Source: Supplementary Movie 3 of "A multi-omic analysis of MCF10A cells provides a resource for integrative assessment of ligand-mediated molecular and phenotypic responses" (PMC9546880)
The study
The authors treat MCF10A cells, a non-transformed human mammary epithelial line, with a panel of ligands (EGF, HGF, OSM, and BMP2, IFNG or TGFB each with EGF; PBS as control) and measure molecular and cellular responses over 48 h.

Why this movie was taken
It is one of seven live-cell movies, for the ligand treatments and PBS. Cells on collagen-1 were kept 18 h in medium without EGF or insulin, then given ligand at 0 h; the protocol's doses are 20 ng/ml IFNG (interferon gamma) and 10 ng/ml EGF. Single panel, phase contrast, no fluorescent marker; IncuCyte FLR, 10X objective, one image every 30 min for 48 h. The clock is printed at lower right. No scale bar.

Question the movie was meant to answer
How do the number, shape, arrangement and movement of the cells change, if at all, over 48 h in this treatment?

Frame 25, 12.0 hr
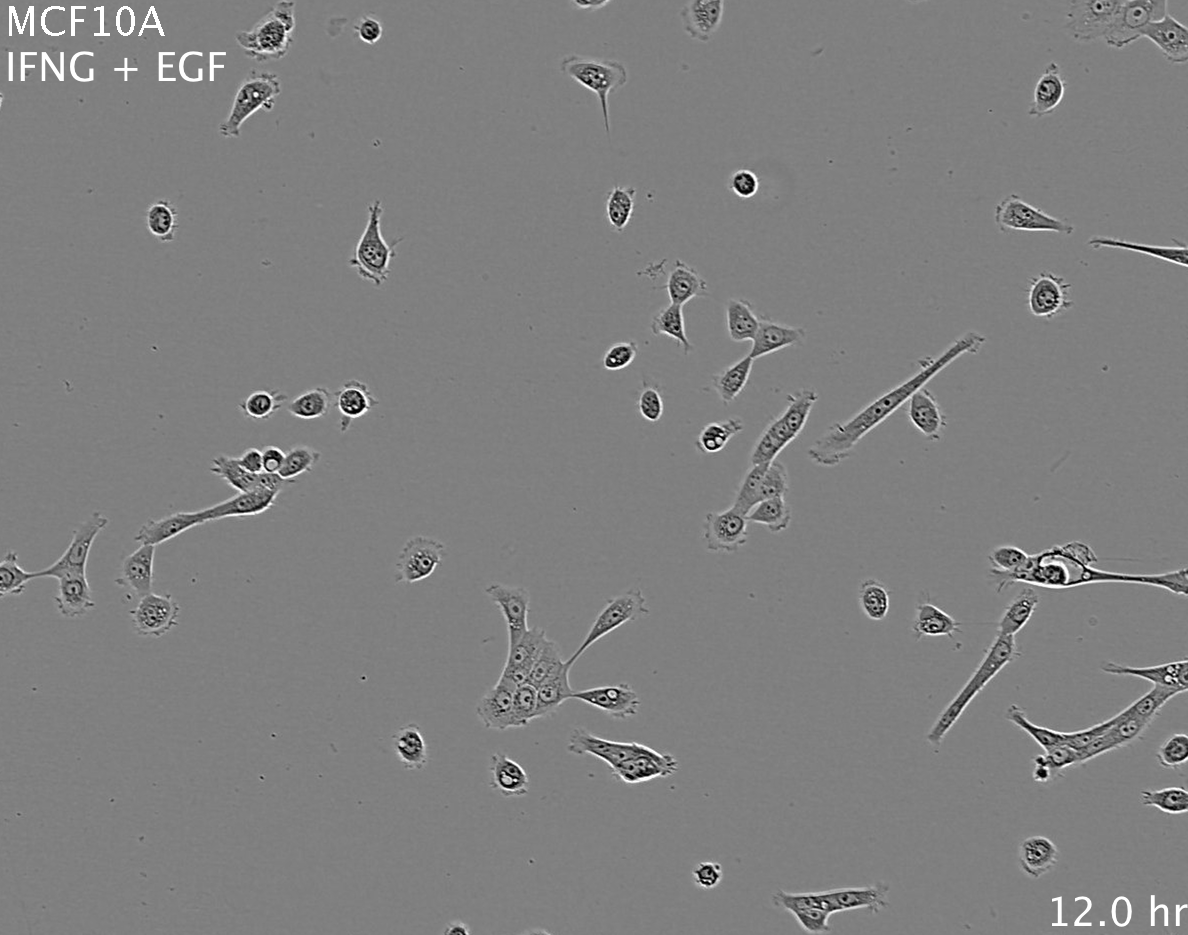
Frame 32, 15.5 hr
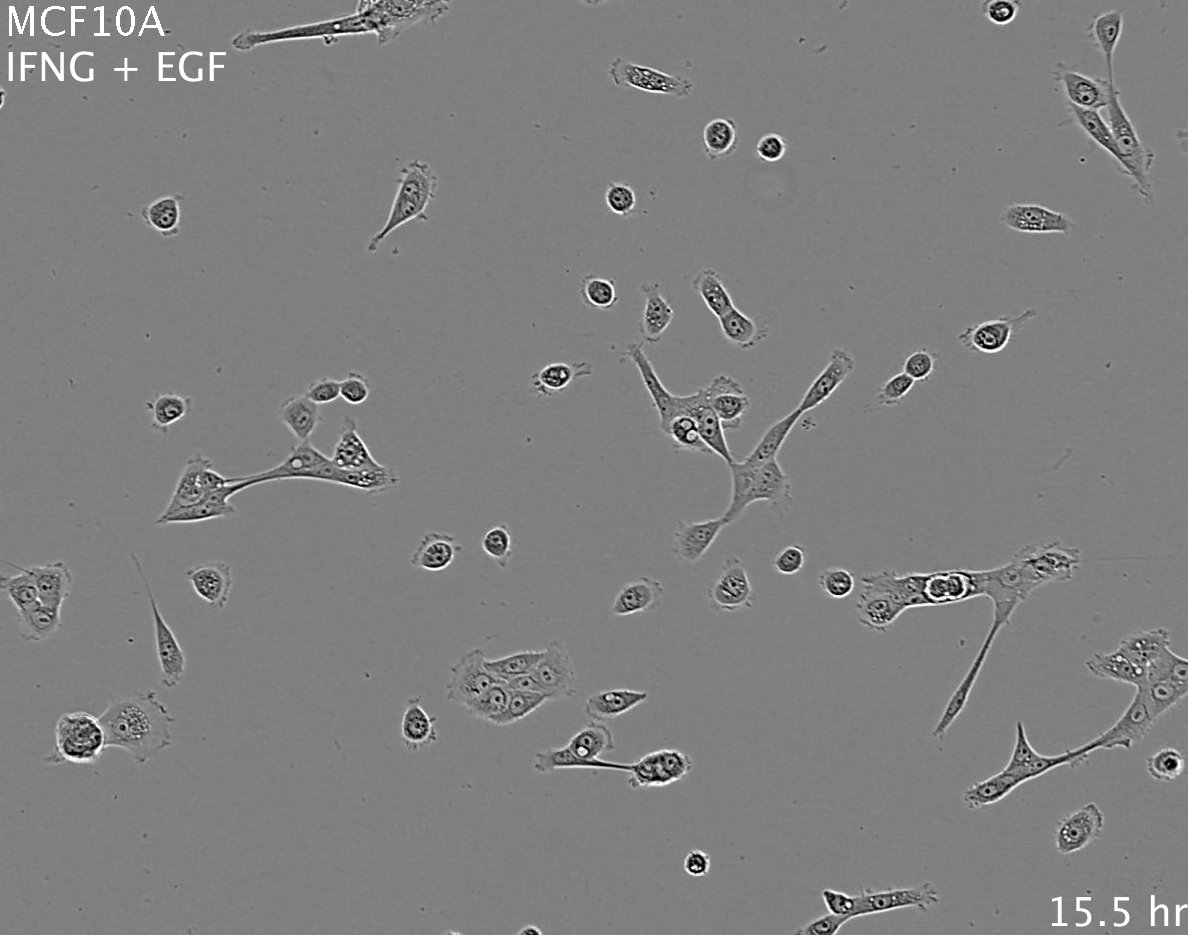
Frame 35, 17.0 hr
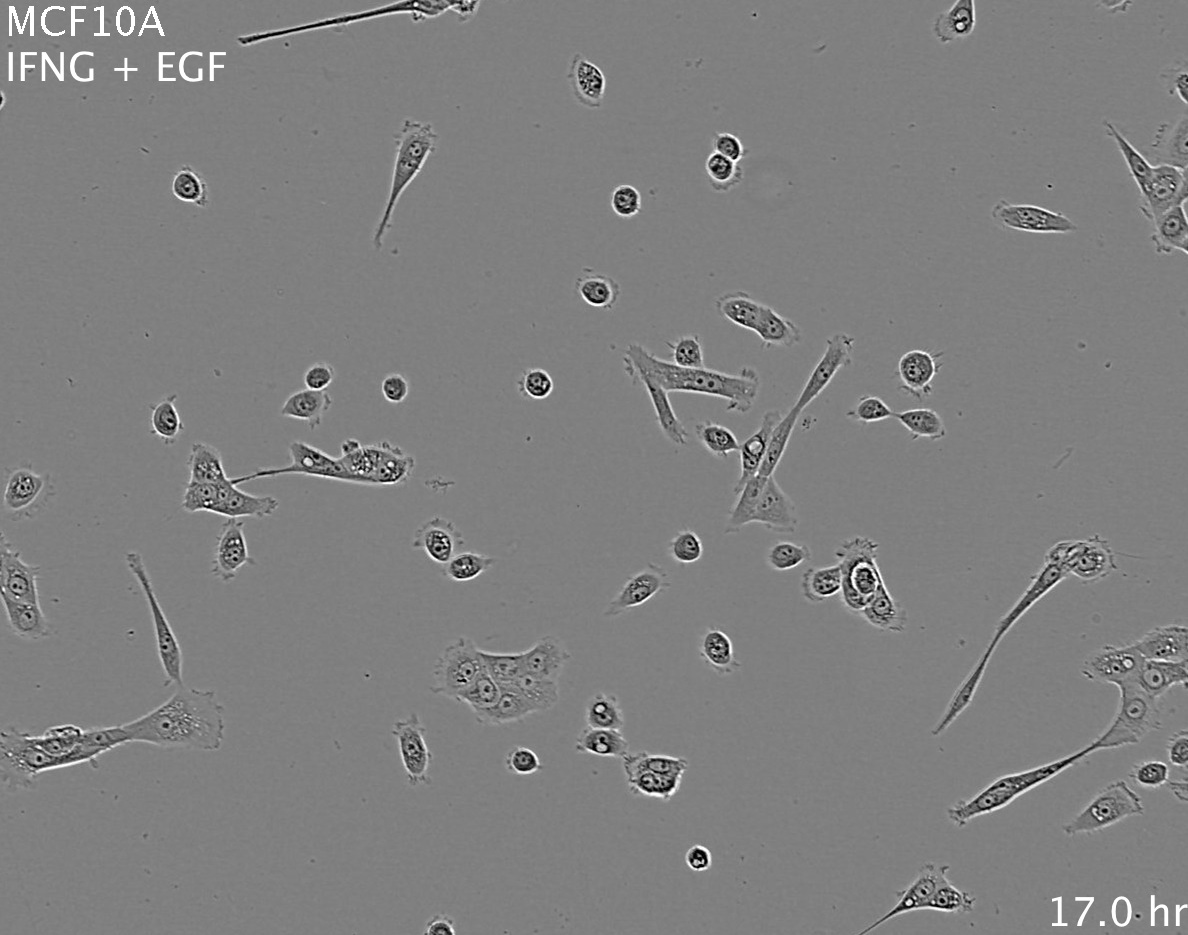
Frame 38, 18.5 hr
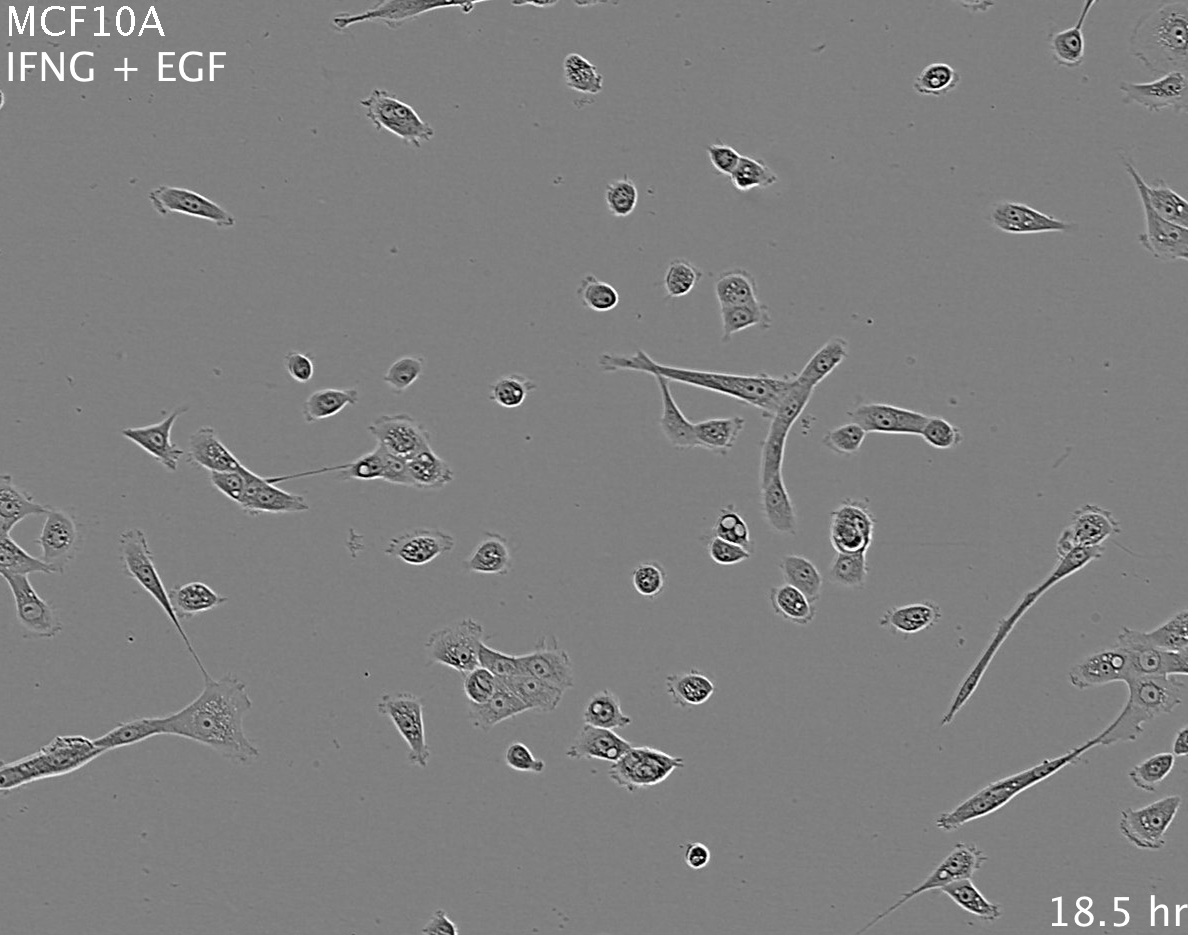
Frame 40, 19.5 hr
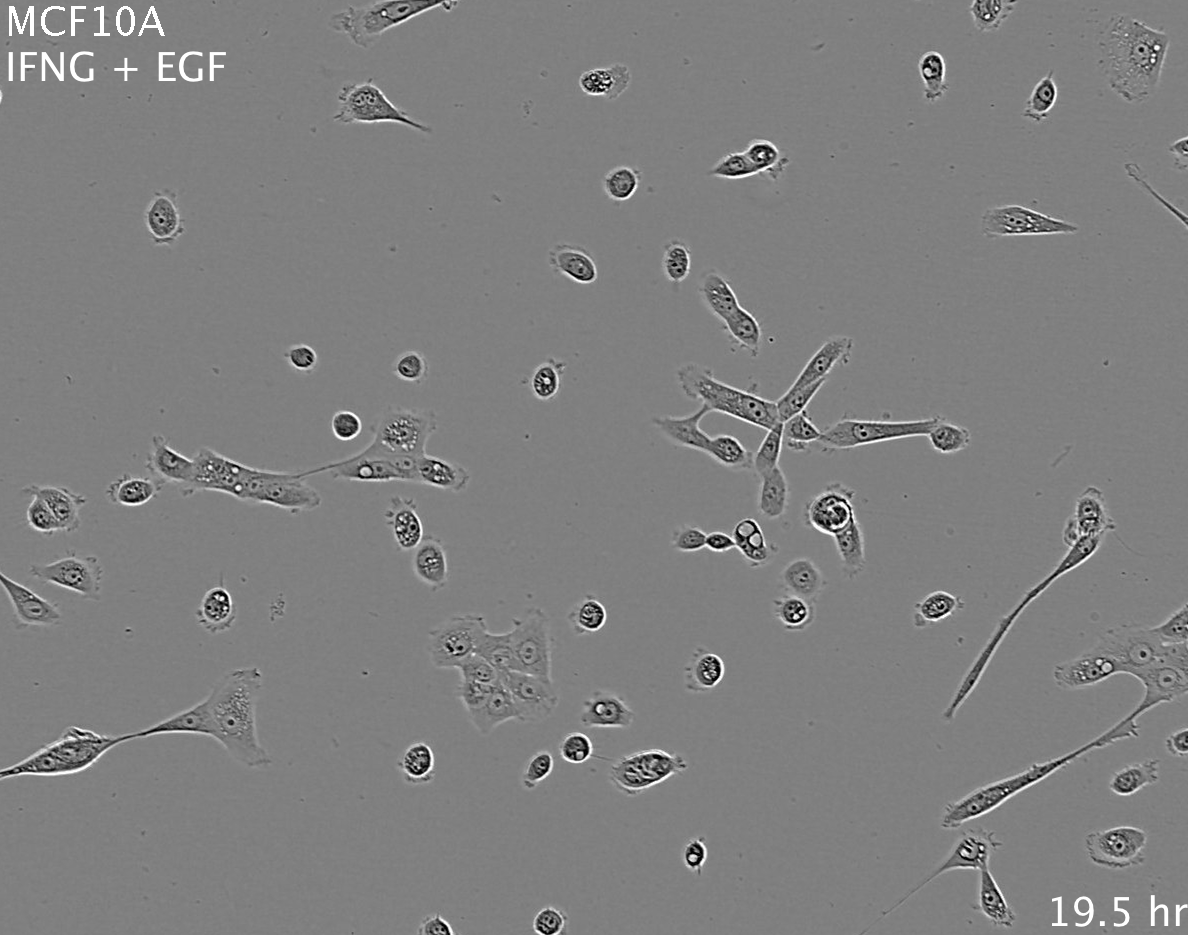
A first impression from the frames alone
Vacuoles appear early in some singles, then build up in a subset of cells. Seen: clear vacuoles are already present in several small singles by about 9.5-12 h, before compaction, and are conspicuous in many sheet members by 40-48 h. Adjacent cells differ sharply: some hold several large vacuoles, others none. From the earlier automatic count, the sister EGF movies have few. Inference: cells may differ in macropinocytosis or lysosomal handling, with IFNG raising the fraction that crosses a threshold. Crowding alone would not explain the early singles. IFNG as cause is unproven because each condition has one field.

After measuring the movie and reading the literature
Clear vacuoles build up in an interferon-gamma field
In the one filmed interferon-gamma plus EGF field, clear bubbles appear within hours in a few single breast epithelial cells and later enlarge in some cells, more than in the one EGF and one HGF field scored, but a TGF-beta plus EGF field also has many and a bubble-filled cell is present at time zero without either ligand.

The deciding tests, replicate wells, JAK inhibition and a fluid or lysosome tracer, cannot be run on these files. What follows concerns one field per condition.

MCF10A cells in the IFNG+EGF movie carry sharply bounded, phase-bright vacuoles with a dark rim, and these begin in single cells. At the left group one small cell already has bright dots at 0 h; two vesicles are visible by 3-5 h and one larger vacuole by about 6-7 h. A second cell acquires several between 6 and 9.5 h. Later, some sheet members hold several while neighbours hold none, and two vacuoles in one cell appear to merge between frames 94 and 96.

I pooled automatic candidates, shuffled them without labels and scored each by eye. At similar cell area the IFNG+EGF field has 40 vacuoles, against 6 in EGF and 4 in HGF, though those two frames are about 5 h earlier. At 48 h it has 46, against 11 and 3 in larger cell areas. Between 29.5 and 48 h the number hardly rises, but vacuoles of radius 7 px or more go from 6 to 17: the late build-up is mostly enlargement.

Several results limit the interpretation. TGFB+EGF has 24 at matched area and 29 at 48 h. In PBS one cell is packed with large vacuoles at 0 h and clears nearly all by 15-18 h. A TGFB+EGF cell has very large ones by 9.5 h. Unscored detector densities in OSM and PBS overlap those of IFNG at some times; many such hits are false, but those two movies were not blind-scored.

So vacuoles do not require IFNG, and the early singles are not evidence for it. The best account is endocytic or lysosomal vacuoles, made by MCF10A cells anyway, that here persist and enlarge in a subset. Phase contrast cannot identify the compartment. Some rimmed bodies contain a rounded cell and may be cell-in-cell structures. A general effect of slowed growth, and founder sampling, both remain open. Crowding cannot explain onset. The threshold idea is untested.

The source text and supplement searches returned nothing on vacuoles, and Fig 2 plots no such measure; other figures were not opened. The nearest opened paper describes coalescing giant vacuoles in suspended, actin-disrupted MCF10A cells (PMC11542918). What is left is accumulation in adherent cells in one IFNG+EGF field: a plausible new case of a familiar kind, with cause unproven.

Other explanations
1. General effect of slowed growth or stress under EGF plus a growth-suppressing ligand (about 30%). For: TGFB+EGF 24 vacuoles at matched area and 29 at 48 h; the paper reports IFNG and TGFB reduce growth. Against: HGF, also with low EdU in Fig 2d, has 4 and 3. TGFB vacuoles look smaller and more numerous per cell.
2. Field or founder sampling (about 25%). For: one field per condition; dots in a cell at frame 1. Against: 18-19 spatial groups spread over the field. Lineages were not traced, so this is open.
3. Cell-in-cell (entosis) remnants (about 15% for many vacuoles; likely for a few). For: rounded bodies in rimmed vacuoles, frames 36-66 and frame 60. Against: the 2 early sites followed show no engulfed cell.
4. Gaps between cells (under 10% for most): some bright areas are gaps (frames 27-29), but vacuoles also travel inside single cells.
5. Crowding: cannot explain onset, as the first vacuolated cells are singles; a contribution to later enlargement is not excluded.
6. Optical artefact: under 3% for the accepted vacuoles; explains many raw detector hits.

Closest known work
Nearest opened: PMC11542918. Same: MCF10A, vacuoles that coalesce, macropinocytosis-like route. Differs: suspended cells, mainly with actin disruption, no interferon in the passages returned. Left as new: accumulation in adherent MCF10A in one IFNG+EGF field, cause unproven.
PMC12485869 (passages read): EGF, IFNG and OSM in MCF10A; motility and signalling, no vacuole passage returned.
PMC7278945 (passages read): review, cytokines including interferon gamma and endocytosis of gut junction proteins; no vacuole description in the passages returned.
Abstract only: PMC7948989, LY6D and macropinocytic vacuoles in senescent cells; PMC4329815, review of perturbed macropinocytosis with enlarged vacuoles; PMC10160022, MCF10A morphology trajectories after ligands.
Recalled, not found or checked: interferon gamma causing macropinocytosis-like vacuoles in intestinal T84 cells (Bruewer 2005; Utech 2005).

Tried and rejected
First spot detector: segmented PBS noise as cell and lost large vacuoles. Raw second-detector counts: include nuclei and debris, and overlap between IFNG, OSM and PBS; reported but not used for the contrast. Replaced by patch scoring: one scorer, not perfectly blind as some cells are recognisable. Not done: patch scoring of OSM and PBS, fraction of cells vacuolated, lineage tracing of sisters, BMP2 movie. Crowding rejected for onset only.

